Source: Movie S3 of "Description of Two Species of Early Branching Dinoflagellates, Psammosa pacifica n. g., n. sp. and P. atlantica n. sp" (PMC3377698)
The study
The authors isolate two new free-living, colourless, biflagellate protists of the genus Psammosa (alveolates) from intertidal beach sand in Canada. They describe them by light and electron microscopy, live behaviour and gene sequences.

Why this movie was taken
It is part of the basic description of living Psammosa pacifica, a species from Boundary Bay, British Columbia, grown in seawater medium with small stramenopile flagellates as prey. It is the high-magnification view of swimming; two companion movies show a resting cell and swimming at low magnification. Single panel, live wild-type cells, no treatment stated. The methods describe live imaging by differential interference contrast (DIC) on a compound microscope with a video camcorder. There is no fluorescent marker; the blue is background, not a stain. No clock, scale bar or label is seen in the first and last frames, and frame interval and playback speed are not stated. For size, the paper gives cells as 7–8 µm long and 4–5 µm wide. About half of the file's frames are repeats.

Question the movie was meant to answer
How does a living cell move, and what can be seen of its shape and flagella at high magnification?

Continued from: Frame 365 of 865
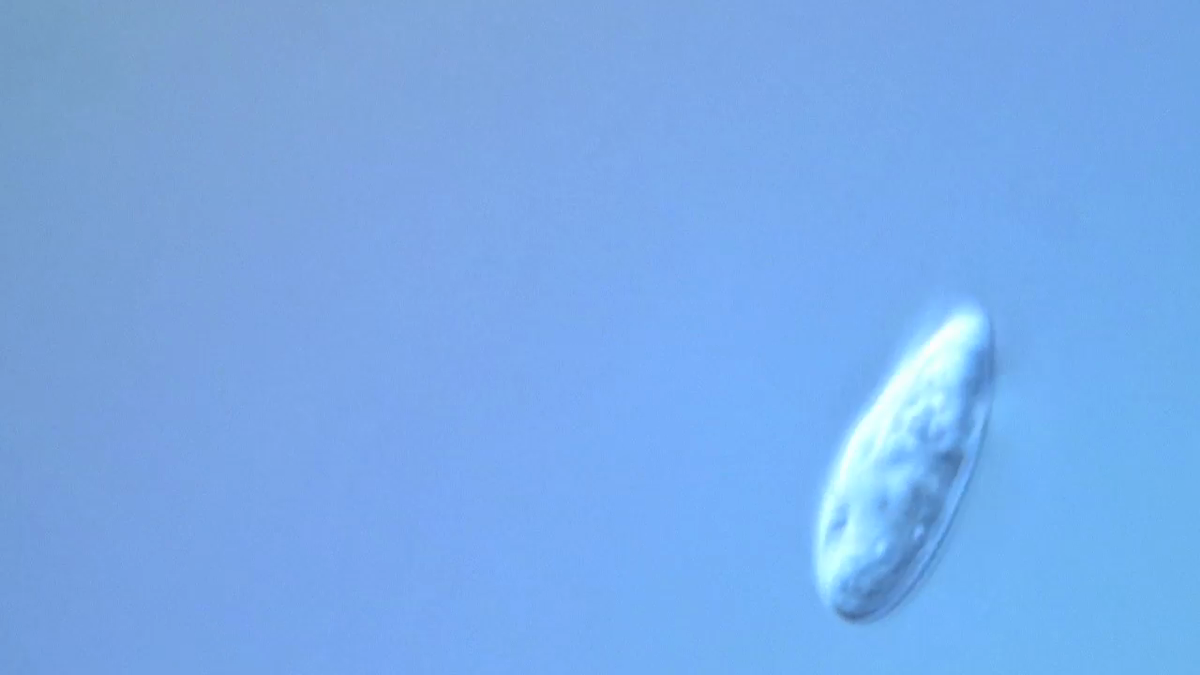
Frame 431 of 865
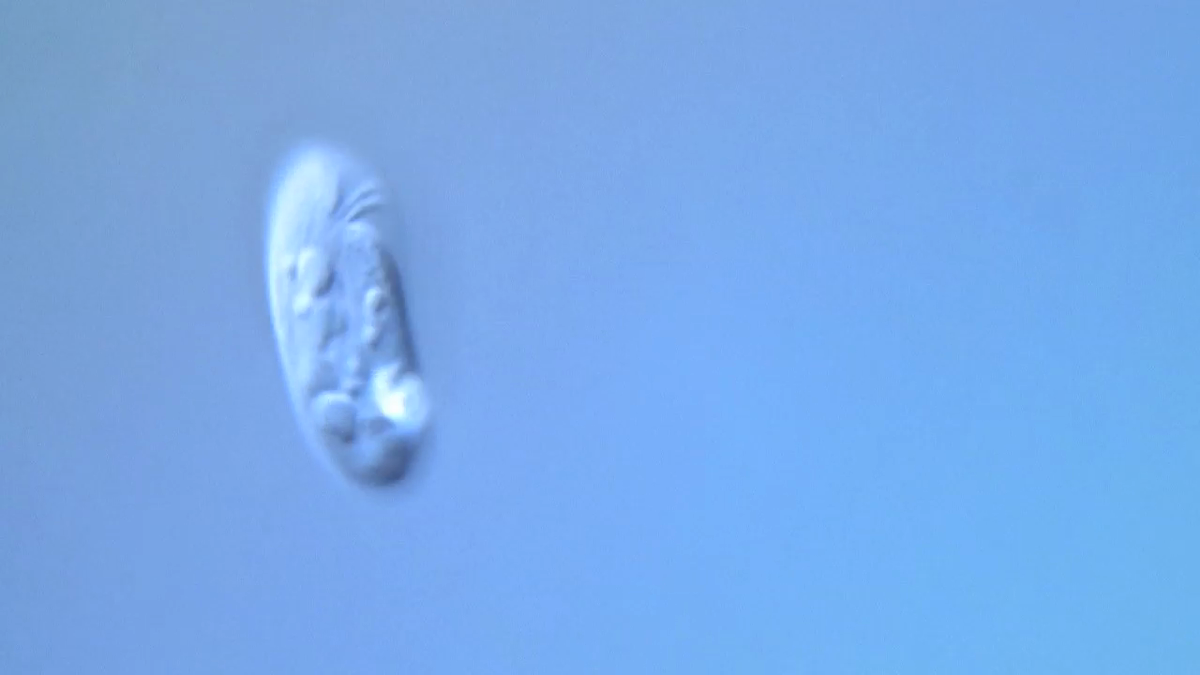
Psammosa makes another clockwise turn, from heading obliquely down through leftward to nearly straight up, and this time part of the body stays in view throughout. That supports the inference that the off-view loops belonged to one turning cell. The turn comes as two separate swings. Between them the rounded end, pointing obliquely up, drops back to nearly level, but this reversal happens abruptly between neighbouring frames with a sideways jump and no blur. It probably reflects a break in the recording or a nudge of the stage, not swimming.

The notch passes from right to left, back to right with fanned strands, then is hidden behind a broad, foreshortened face, reappears on the left as the cell swings upward, and returns to the right. The body has therefore rolled about two turns, with one swing in each. The last swing turns it by about 75 degrees, after which the heading holds.

Now the notch region faces us partly, showing several fine curved lines fanned across it, probably a beating flagellum or folds of the depression's wall. A faint thread also trailed behind the rear just before. The bright inclusion is again on the notch side, beside other rounded bodies, possibly food vacuoles or reserves.

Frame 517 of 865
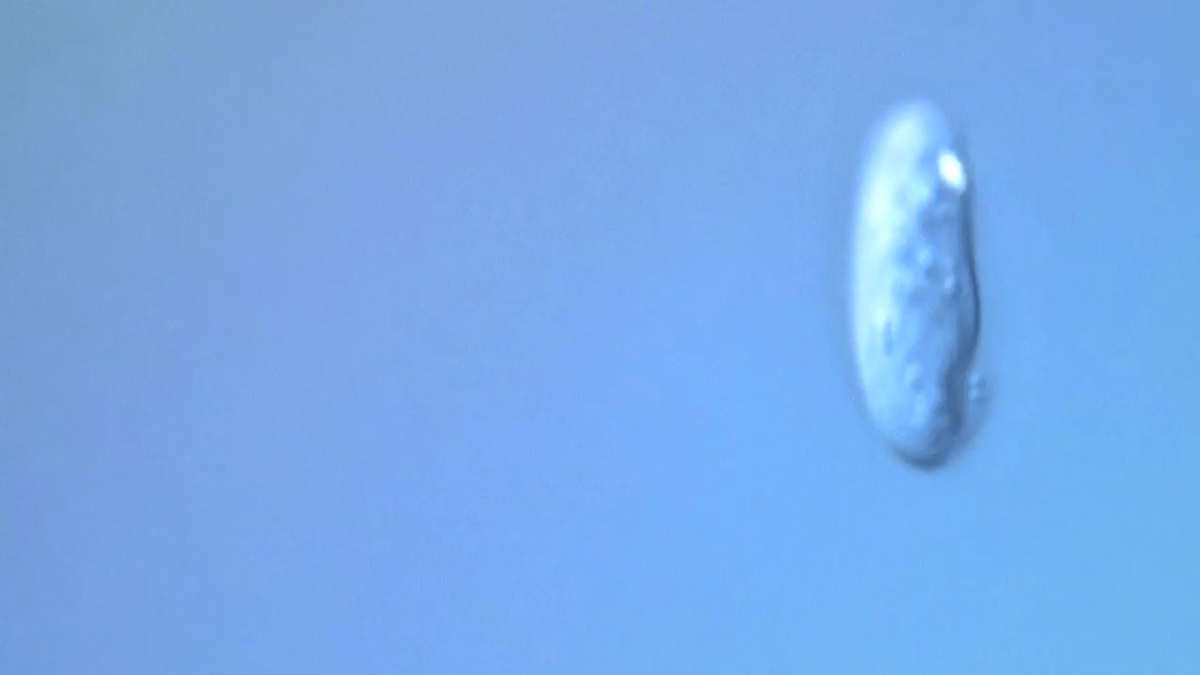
Psammosa completes another clockwise loop, and its body marks part of the arc. The cell leaves heading up, grazes the edge of the view side-on, then comes back diagonally with its rounded end leading and swings straight down about one and a half body lengths from its outbound path. It is fully out of sight only briefly, so one cell swimming steadily is the best reading, although stage movement could still contribute.

On the diagonal stretch the heading stays nearly constant while the subapical notch, with several curved strands fanned from it, lies on the right flank. The notch then turns under a broad face, and as it emerges on the left, with the bright rear inclusion on the same side, the cell lunges and swings clockwise. The rigid body has probably rolled half a turn. The sense of turning is always clockwise, but its rate clearly depends on where the flagella face: the cell turns when the notch is coming onto the left flank and hardly at all when it is on the right. That fits off-axis thrust modified by nearby glass, or a beat that changes through the roll.

The strands are probably the beating flagella, but one flagellum cannot be separated from two. The slender profile again suggests a flattened body seen edge-on.

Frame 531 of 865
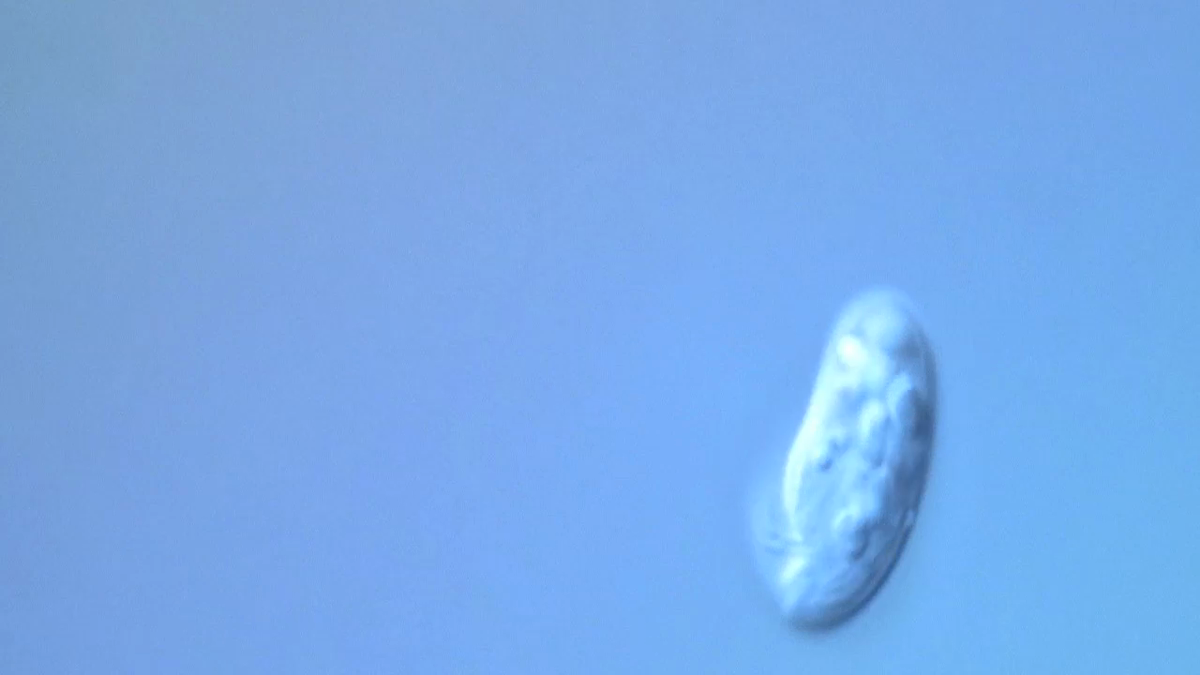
Psammosa rolls about half a turn while swimming just over half a body length, repeating almost exactly a sequence seen earlier on another downward run. The notch and its tuft fade from one flank, a broad, smooth face hides them, and a thin clear lobe bounded by a ridge emerges on the opposite flank. The ridge then becomes the body's edge, leaving the notch in profile, with the bright rear inclusion back on the same side. Because the notch vanishes behind a granular face, the depression probably passes along the side away from us.

Both runs take about 14 frames and cover similar distances, at roughly one turn per body length or slightly more. The advance is uneven in both: the clockwise swing ends within the first few frames, which carry the cell about two-fifths of the way, and then it moves more slowly on a heading that holds to within a few degrees. Rolling, speed and turning thus repeat together, as expected of a rigid body driven by a regular cycle of thrust and drag.

Fine curved lines within the lobe strengthen its link to the flagellar depression. They could be successive positions of a beating flagellum or folds in its wall; neither flagellum can be traced.

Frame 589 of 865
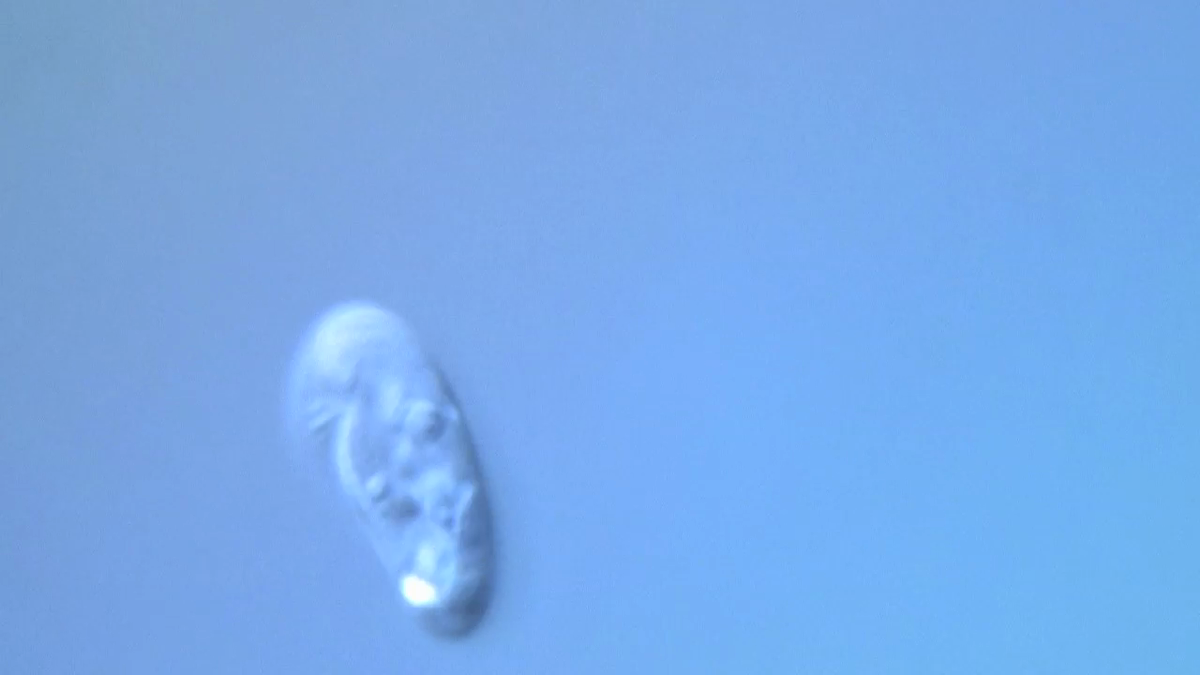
Psammosa makes a tight clockwise turn, going from obliquely downward through leftward to up and left in one large, fast swing. The cell holds its heading at first, then lunges; its blurred rear leaves the view and a rounded end emerges within ten frames, less than a body length away. Outbound and return paths lie about one body length apart, closer than in earlier loops, so the size of each swing varies; closer contact with the glass or a change in beating could increase it, and stage movement may contribute.

Rolling continues after the turn. With the heading steady, the subapical notch and its splayed strands lie on the right flank; they are then hidden, and come onto the left, where the bright rear inclusion joins them, just as the next swing begins. That is the same order as in earlier cycles. Two bright inclusions now show near the rear tip.

As the cell left, a very faint line extended beyond its pointed rear. Similar lines have appeared behind the rear before, and once one was seen to swing sideways, so it is probably a flagellum trailing back from the front depression.

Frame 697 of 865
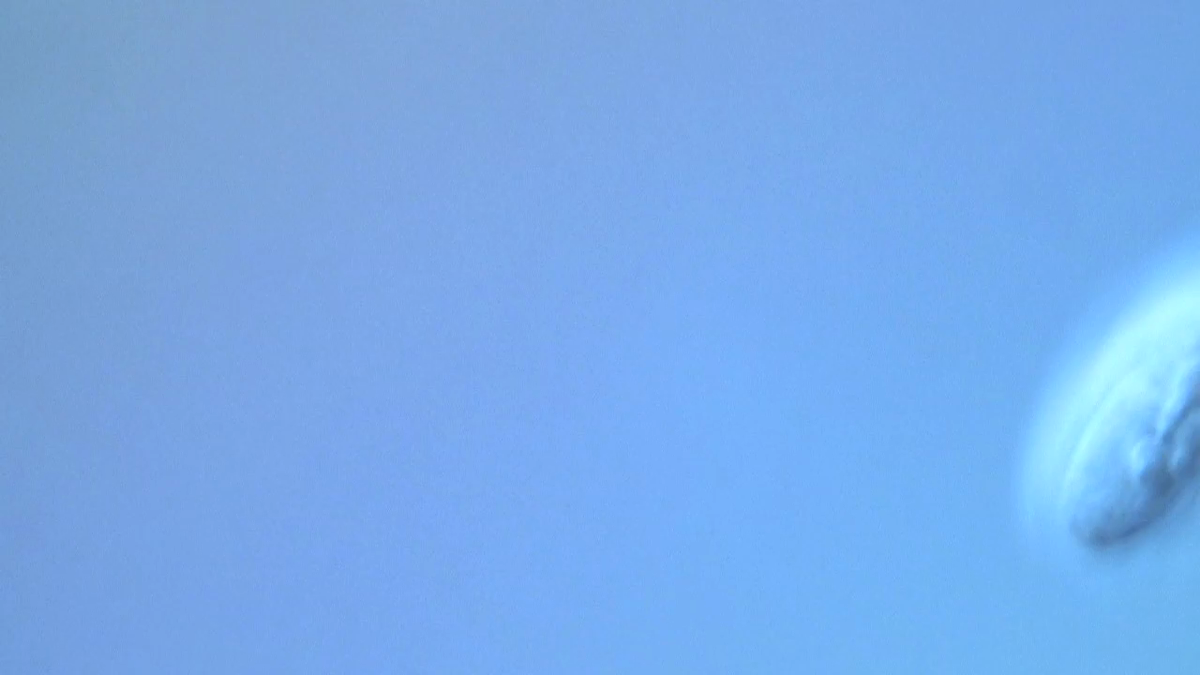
Psammosa finishes its swing to a steeply upward heading and then makes a wider clockwise loop: it holds that heading, swings out of view, skims the edge, comes back pointing down, holds again, and finally swings to obliquely down the other way. Its upward and downward paths lie nearly two body lengths apart, against about one in the previous turn. The direction of turn is therefore consistent while its tightness varies. The cell is wholly out of sight only momentarily, with no sign of a pause, although stage movement could contribute.

As the first swing ends, a thin thread trails behind the rear and, over a few frames, sweeps out beyond the left flank. It moves with the cell yet changes its angle to it, as a flagellum would, and adhering debris would probably not; it is likely the posterior flagellum, labelled on a resting cell in the authors' companion movie.

Early in the loop the subapical notch switches from the left to the right flank within about 0.6 body length, again close to half a roll. On return, small projections and then several fine strands show on the right flank, and the strands appear on the left as the last swing begins. Now a fine curved line follows the right flank beside a blurred margin, but focus is poor here.

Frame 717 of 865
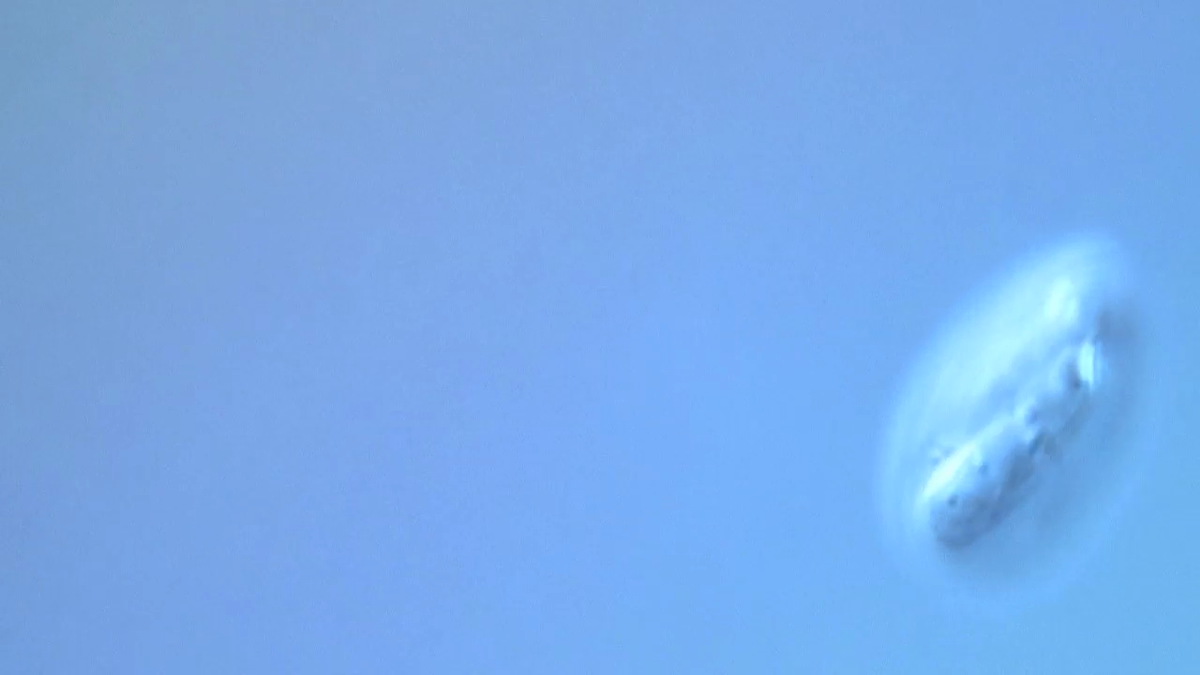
Psammosa rolls from a narrow profile onto a broad face and then back toward its edge, while making slow and partly sideways progress. In 20 frames its rounded end shifts by only about two-fifths of a body length, much of it across its own axis, and the heading stays within about 12 degrees. This is the slow, straight half of its cycle, when the notch is coming onto the right flank, but it is slower than the same stage of earlier rolls. The front is sharp while the rear blurs, so the cell is tilted in depth, and foreshortened motion could explain the difference; weaker thrust, drag near the glass or stage movement could also contribute.

The broad face carries several small, sharp granules or pits that keep their spacing and move together toward the left flank as the body turns. This is good evidence for rolling by a nearly rigid cell. They might be vesicles or docked trichocysts, which this species has [PMC3879320], but DIC cannot identify them. On the right flank, a ridge with a shoulder appears, then a small tuft behind the tip, so the flagellar depression has probably rolled back into profile.

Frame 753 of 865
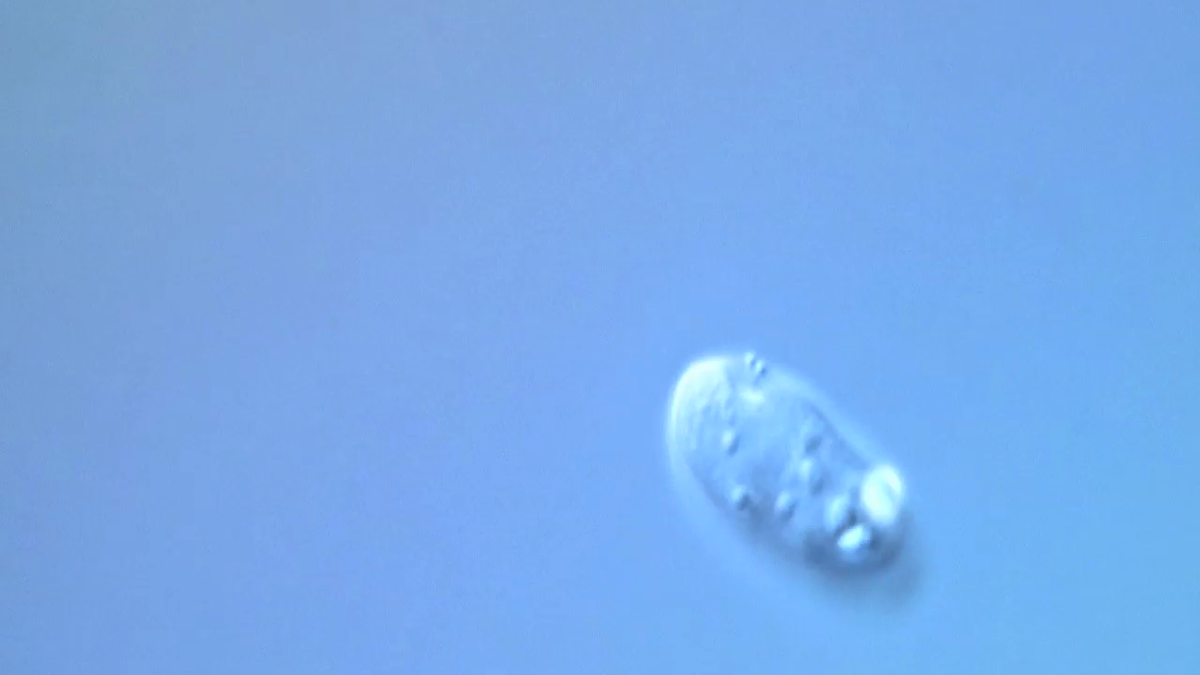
Psammosa makes another clockwise turn, swinging from downward through leftward, then up and left, and slows while still rolling. The swing advances it roughly half a body length in six frames; afterward the rounded end moves only about a sixth of a body length in similar spans, partly sideways toward the notch flank. Such a lunge and slow stretch repeat in every well-seen roll, so this slowing is probably the ordinary second half of the cycle, not a loss of thrust. The foreshortened body suggests some motion in depth as well.

Early in the turn, the granular body ends in a rounded ridge, with a clear front lobe beyond it. This is probably an oblique view into the flagellar depression beneath its thin rim. Bright rear inclusions, now clearly two, pass from the left flank toward the right, where the notch and its strands also emerge, fitting about half a roll. The strands give way to a small pair of projections, perhaps two flagella in optical section, one flagellum caught twice, or attached granules.

The larger inclusion appears as a rounded body roughly 1 µm across. In the companion movie of a resting cell the authors label a similar bright inclusion a refractile body; its contents are not shown here.

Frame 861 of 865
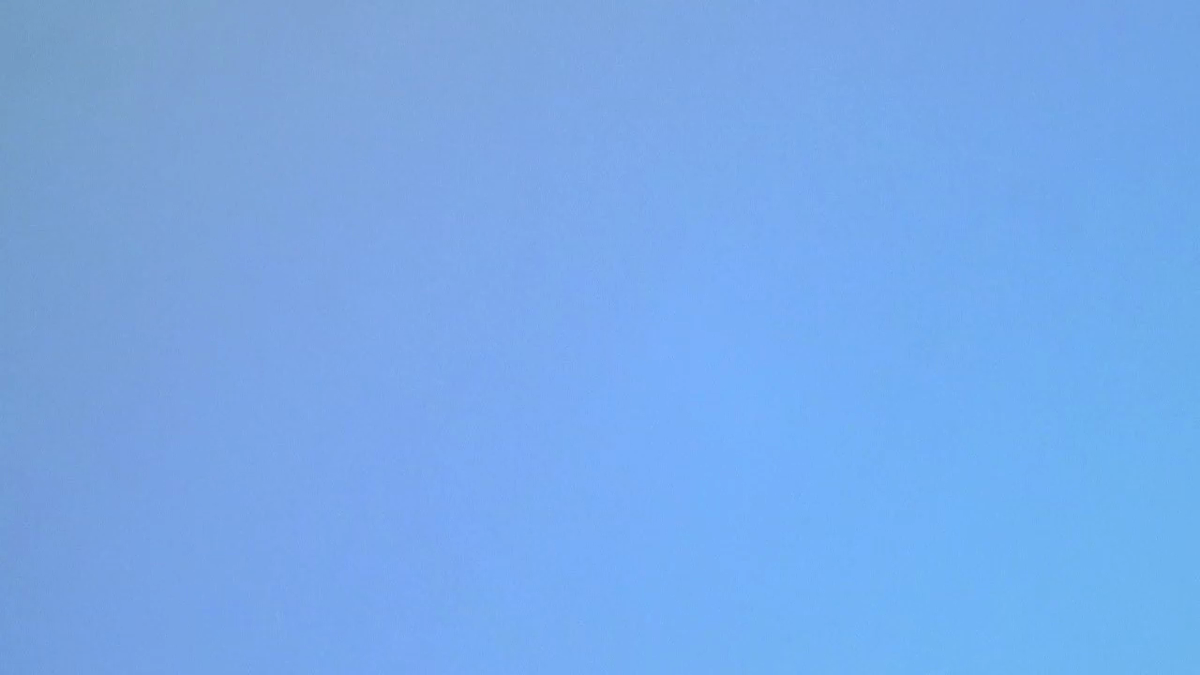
Psammosa swings clockwise again, from up and left to up and right, covering about 0.6 body length in 12 frames, then holds its new heading and swims on more slowly until it leaves rounded end first. This is the same lunge and slow stretch as before.

One more roll is seen almost whole. The small projections on the right flank give way to a broad face and then to a shouldered hollow on the left, just behind the tip, as the cell swings. A bright inclusion crosses sharply in focus from right to left, then returns to the right out of focus at first, so it passes at different depths. That fits a continuing full roll better than rocking to and fro. The notch then reappears on the right with splayed strands.

As the swing ends, a thin thread trails behind the rear and sweeps out to the left flank, probably the posterior flagellum; a similar line shows behind the rear shortly before the cell leaves.

A faint shadow later grazes the edge less than a body length to the right of the exit. It could be the cell starting another clockwise loop, but its identity is uncertain and no cell returns by now.

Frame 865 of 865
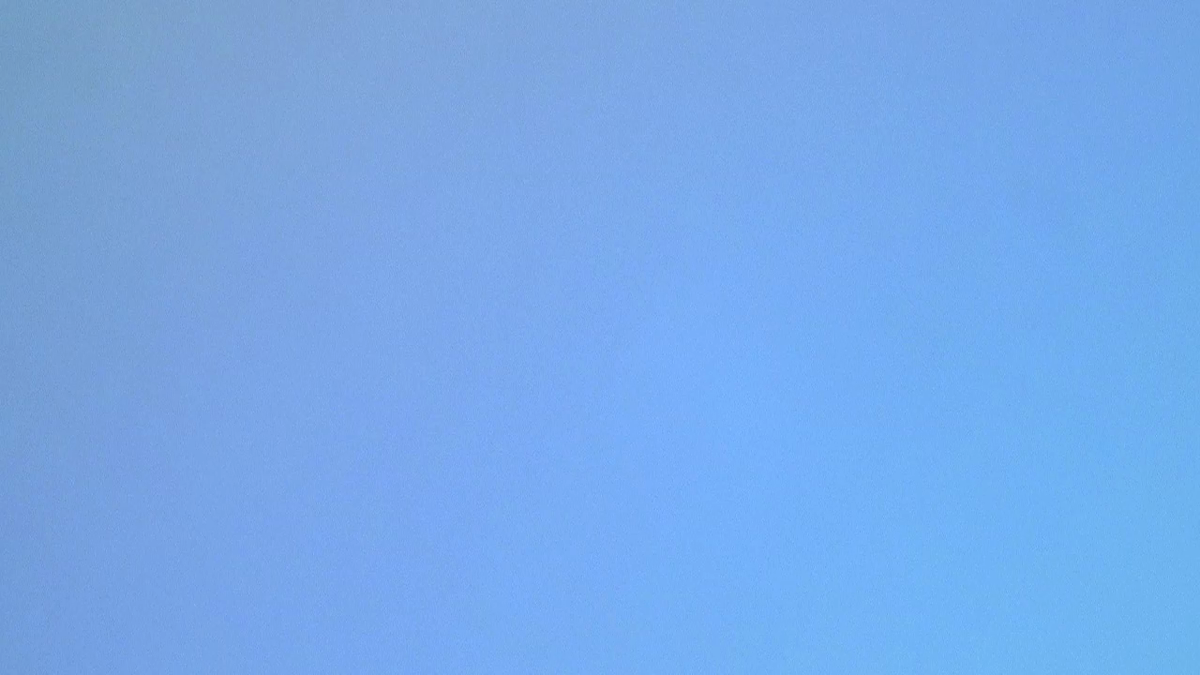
Psammosa stays out of view as the movie ends, and only empty medium remains, so these last frames add nothing about its rolling, turning or flagellar beat. Apart from the one faint shadow, the cell has been missing for about 65 frames, slightly longer than its earlier off-view loops. That does not show that it stopped, because a somewhat wider loop would explain it, but the final clockwise loop stays unconfirmed.

The question is therefore answered in part: a nearly rigid, probably flattened cell swims rounded end first, rolls as it advances and turns clockwise in this view by a fast swing once per roll, with a slower, straighter stretch between. A subapical depression carries strands that are probably a beating flagellum, and a faint thread repeatedly seen behind or beside the rear is probably the other. Whether the turning bias comes from the flagellar beat itself or from drag near the glass cannot be settled here, nor can the work of each flagellum, which would need faster imaging that resolves both from base to tip.

